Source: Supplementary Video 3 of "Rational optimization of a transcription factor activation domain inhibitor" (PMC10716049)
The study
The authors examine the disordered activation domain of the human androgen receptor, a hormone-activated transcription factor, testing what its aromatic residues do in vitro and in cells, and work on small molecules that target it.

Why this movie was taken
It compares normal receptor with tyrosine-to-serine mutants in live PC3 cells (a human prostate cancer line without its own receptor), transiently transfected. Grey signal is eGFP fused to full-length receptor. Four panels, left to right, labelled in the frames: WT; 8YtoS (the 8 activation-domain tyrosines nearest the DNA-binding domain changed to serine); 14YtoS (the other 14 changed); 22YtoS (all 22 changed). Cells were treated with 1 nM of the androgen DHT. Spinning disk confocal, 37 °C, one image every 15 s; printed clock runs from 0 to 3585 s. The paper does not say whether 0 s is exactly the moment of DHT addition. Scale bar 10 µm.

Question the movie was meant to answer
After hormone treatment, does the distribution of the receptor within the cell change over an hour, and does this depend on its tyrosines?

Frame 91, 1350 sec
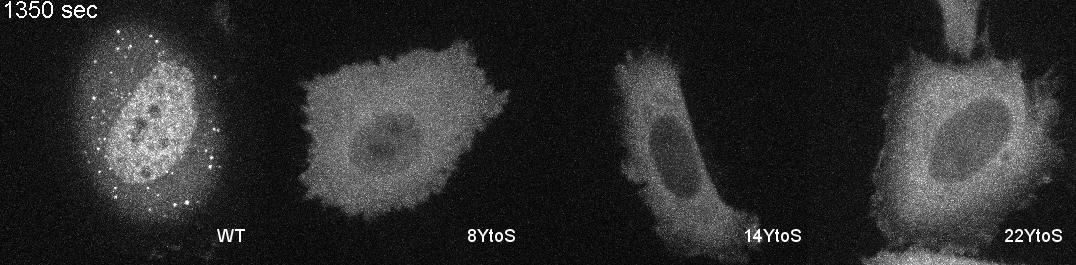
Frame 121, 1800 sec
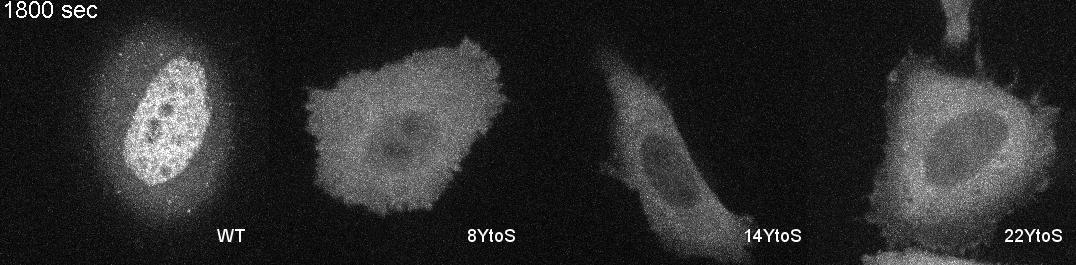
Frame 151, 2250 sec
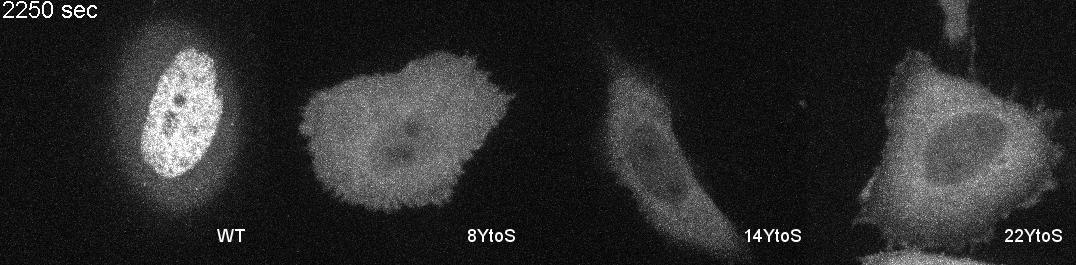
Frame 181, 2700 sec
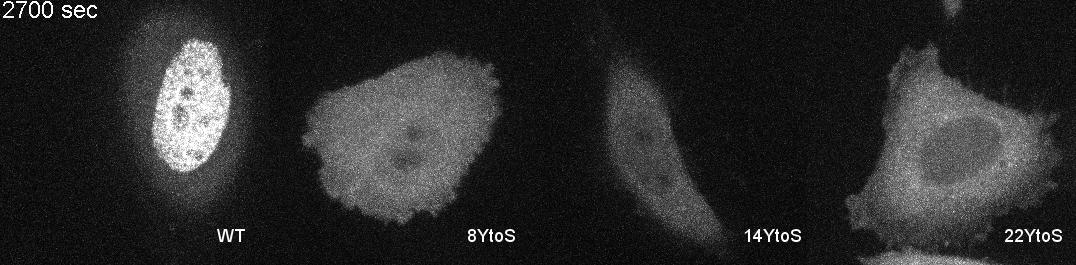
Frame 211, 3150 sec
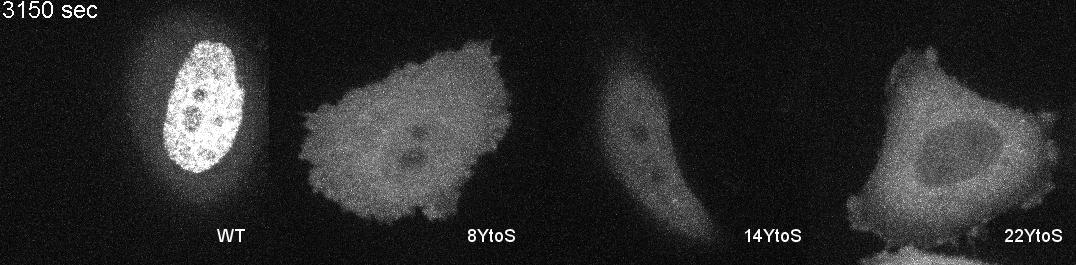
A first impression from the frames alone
The nucleus passes the receptor level at which the cytoplasm condensed, yet forms no large foci. Frames: foci burst out when the diffuse cytoplasm had roughly its frame 7-14 brightness. By about frames 82-96 the nucleoplasm is clearly brighter than that cytoplasm was, and much of it is still below the display limit, yet it shows only fine grain. Inference: the condensation threshold may be compartment-specific. DNA binding, nuclear RNA, coactivators or many competing chromatin sites could keep nuclear assemblies small. Release from cytoplasmic chaperones could instead make only the cytoplasm permissive. The cytoplasmic burst would then be a poor model for nuclear transcription clusters.

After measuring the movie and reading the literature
Nucleus exceeds cytoplasm's receptor level without large droplets
In the two filmed cells whose cytoplasm burst into androgen receptor droplets after hormone, the nucleus later became brighter than that cytoplasm had been, yet showed only a fine grain with no fresh-sized droplets while this could be tested; the cause was not tested.

The deciding tests are missing. To say the nucleus has a higher condensation threshold one must know free receptor in both compartments, and to name a cause one must perturb DNA binding or RNA. These movies give only total, display-scaled brightness.

What is seen: hormone triggers bright receptor droplets in the cytoplasm, which fade as the nucleus fills. In 2 of 2 cells with such a burst, the nucleus later exceeded the cytoplasm's brightness at onset without fresh-sized droplets. In the main movie the cytoplasm is about 100 grey levels above background at onset and the nucleus about 68; by frames 82-96 the nucleus is at 133-143, under 1% clipped. Real droplets pasted into it would stand out in 93% of trials at frames 82 and 89, 66% at 96, but only 20% at 76 and 2% at 240. In Video 1, cell A's nucleus reaches 1.5 times the onset level by frame 60, where 98-100% of pasted droplets would stand out. Half-bright droplets would mostly be missed in both, so small foci are not excluded.

Several measurements cut the other way. Relative to their surroundings, the best nuclear peaks in Video 1 climb to 1.3-1.5 by frames 60-80 and up to 1.7 later, like fading cytoplasmic spots though below fresh droplets at 1.7-1.9. One spot over the main nucleus appears before the cytoplasmic burst. Video 1's other usable cell never had a burst, so it cannot serve as a replicate. Video 2's nucleus never reaches the level.

The nuclear grain itself is real, stable structure. The likeliest reading, inferred, is that nuclear partners divide the receptor among many small clusters, leaving total brightness a poor guide to free receptor. Slow filling against a sudden burst is also possible.

The source paper already goes most of the way: STED nuclear clusters, nuclear clustering against concentration, and the statement that lack of chromatin interactions lets cytosolic condensates grow. It also shows coarse receptor networks in HEK293T nuclei after stronger, longer hormone, so 'no large nuclear assembly' should not be generalised. In what I read, only the level-matched comparison is absent.

The literature counts against the simplest chromatin story: DNA-binding mutants of this receptor form fewer foci or none. Polyhomeotic behaves oppositely, enlarging its condensates when chromatin binding falls.

Verdict: a real observation in two cells, a new instance of a known principle, with its proposed cause untested.

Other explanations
1. Equal thresholds of free receptor; brightness misleads (bound receptor, organelle exclusion, blur, unknown slice or projection, manually set display thresholds). Not excluded: 25%. Overlaps with the main explanation.
2. Kinetics: a sudden cytoplasmic burst overshoots, while the nucleus fills slowly and captures receptor on entry. The burst takes about 60 s and nuclear filling about 30 min. Video 1 cell B fits the concentration part: its nucleus passed its cytoplasm by frame 14, its cytoplasm was 67 when cell A's was about 82, and it had no burst. Not excluded: 12%.
3. Display clipping hides nuclear foci. Contradicted at main frames 82 and 89 and Video 1 cell A frames 45-80; only weakly tested at main frame 96, and open after about frame 131 in the main movie and about 100 in Video 1. 4%.
4. Chaperone release makes only the cytoplasm permissive. Untested; imported receptor is presumably also hormone-bound. 2%.
5. Focus or cell-shape change: the main WT cell rounds up, but Video 1 cell A is flatter and agrees. 2%.

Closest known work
NEAREST: PMC10716049 (source, opened). Same cells and movies; already attributes large cytosolic size to lack of chromatin interactions. Left as new: only the level-matched comparison within the same cell, 2 cells.
PMC9841400 (opened, passages): DNA-binding-pocket mutations significantly decrease AR nuclear foci; inhibitor 14449 reduces foci in cells with minimal effect on droplets in vitro. Same receptor; no cytoplasmic comparison in the passages read.
PMC11506798 (opened, passages; review): stable DNA binding essential for AR nuclear foci; R585K prevents them.
PMC7268505 (opened, passages): glucocorticoid receptor; DNA-binding-impaired monomeric mutant makes no foci, tetrameric mutant more. Different receptor.
PMC9680516 (opened, passages): Polyhomeotic; removing a chromatin-binding disordered region gives large condensates. Same principle, different protein.
PMC10541124 (opened, passages returned were not informative): synthetic droplets; cites work on mechanical frustration of condensation by chromatin, which I did not open.
PMC8613291 and PMC12254321: seen in search only.

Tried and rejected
Otsu nuclear masks before about frame 76 leaked into bright cytoplasm; ellipse and central disk used instead. First spot counts included the printed WT label; masked and recounted for early frames, and the late cytoplasmic counts in a check are not used. The fixed ROI for Video 1 cell B lost the cell; redone with a cell mask, where the early nuclear ellipse sits slightly off-centre. Cell B was dropped as a replicate because it lacks a burst. The already nuclear top cell of Video 1 is clipped 7-18% and was excluded. Spots over the Video 2 nucleus (2-3, DoG up to 93) may be cytoplasmic droplets above or below it. My earlier probability of 0.25 was lowered after a check (coarse nuclear networks in HEK293T) and a check (nuclear peak ratios approaching those of fading droplets).

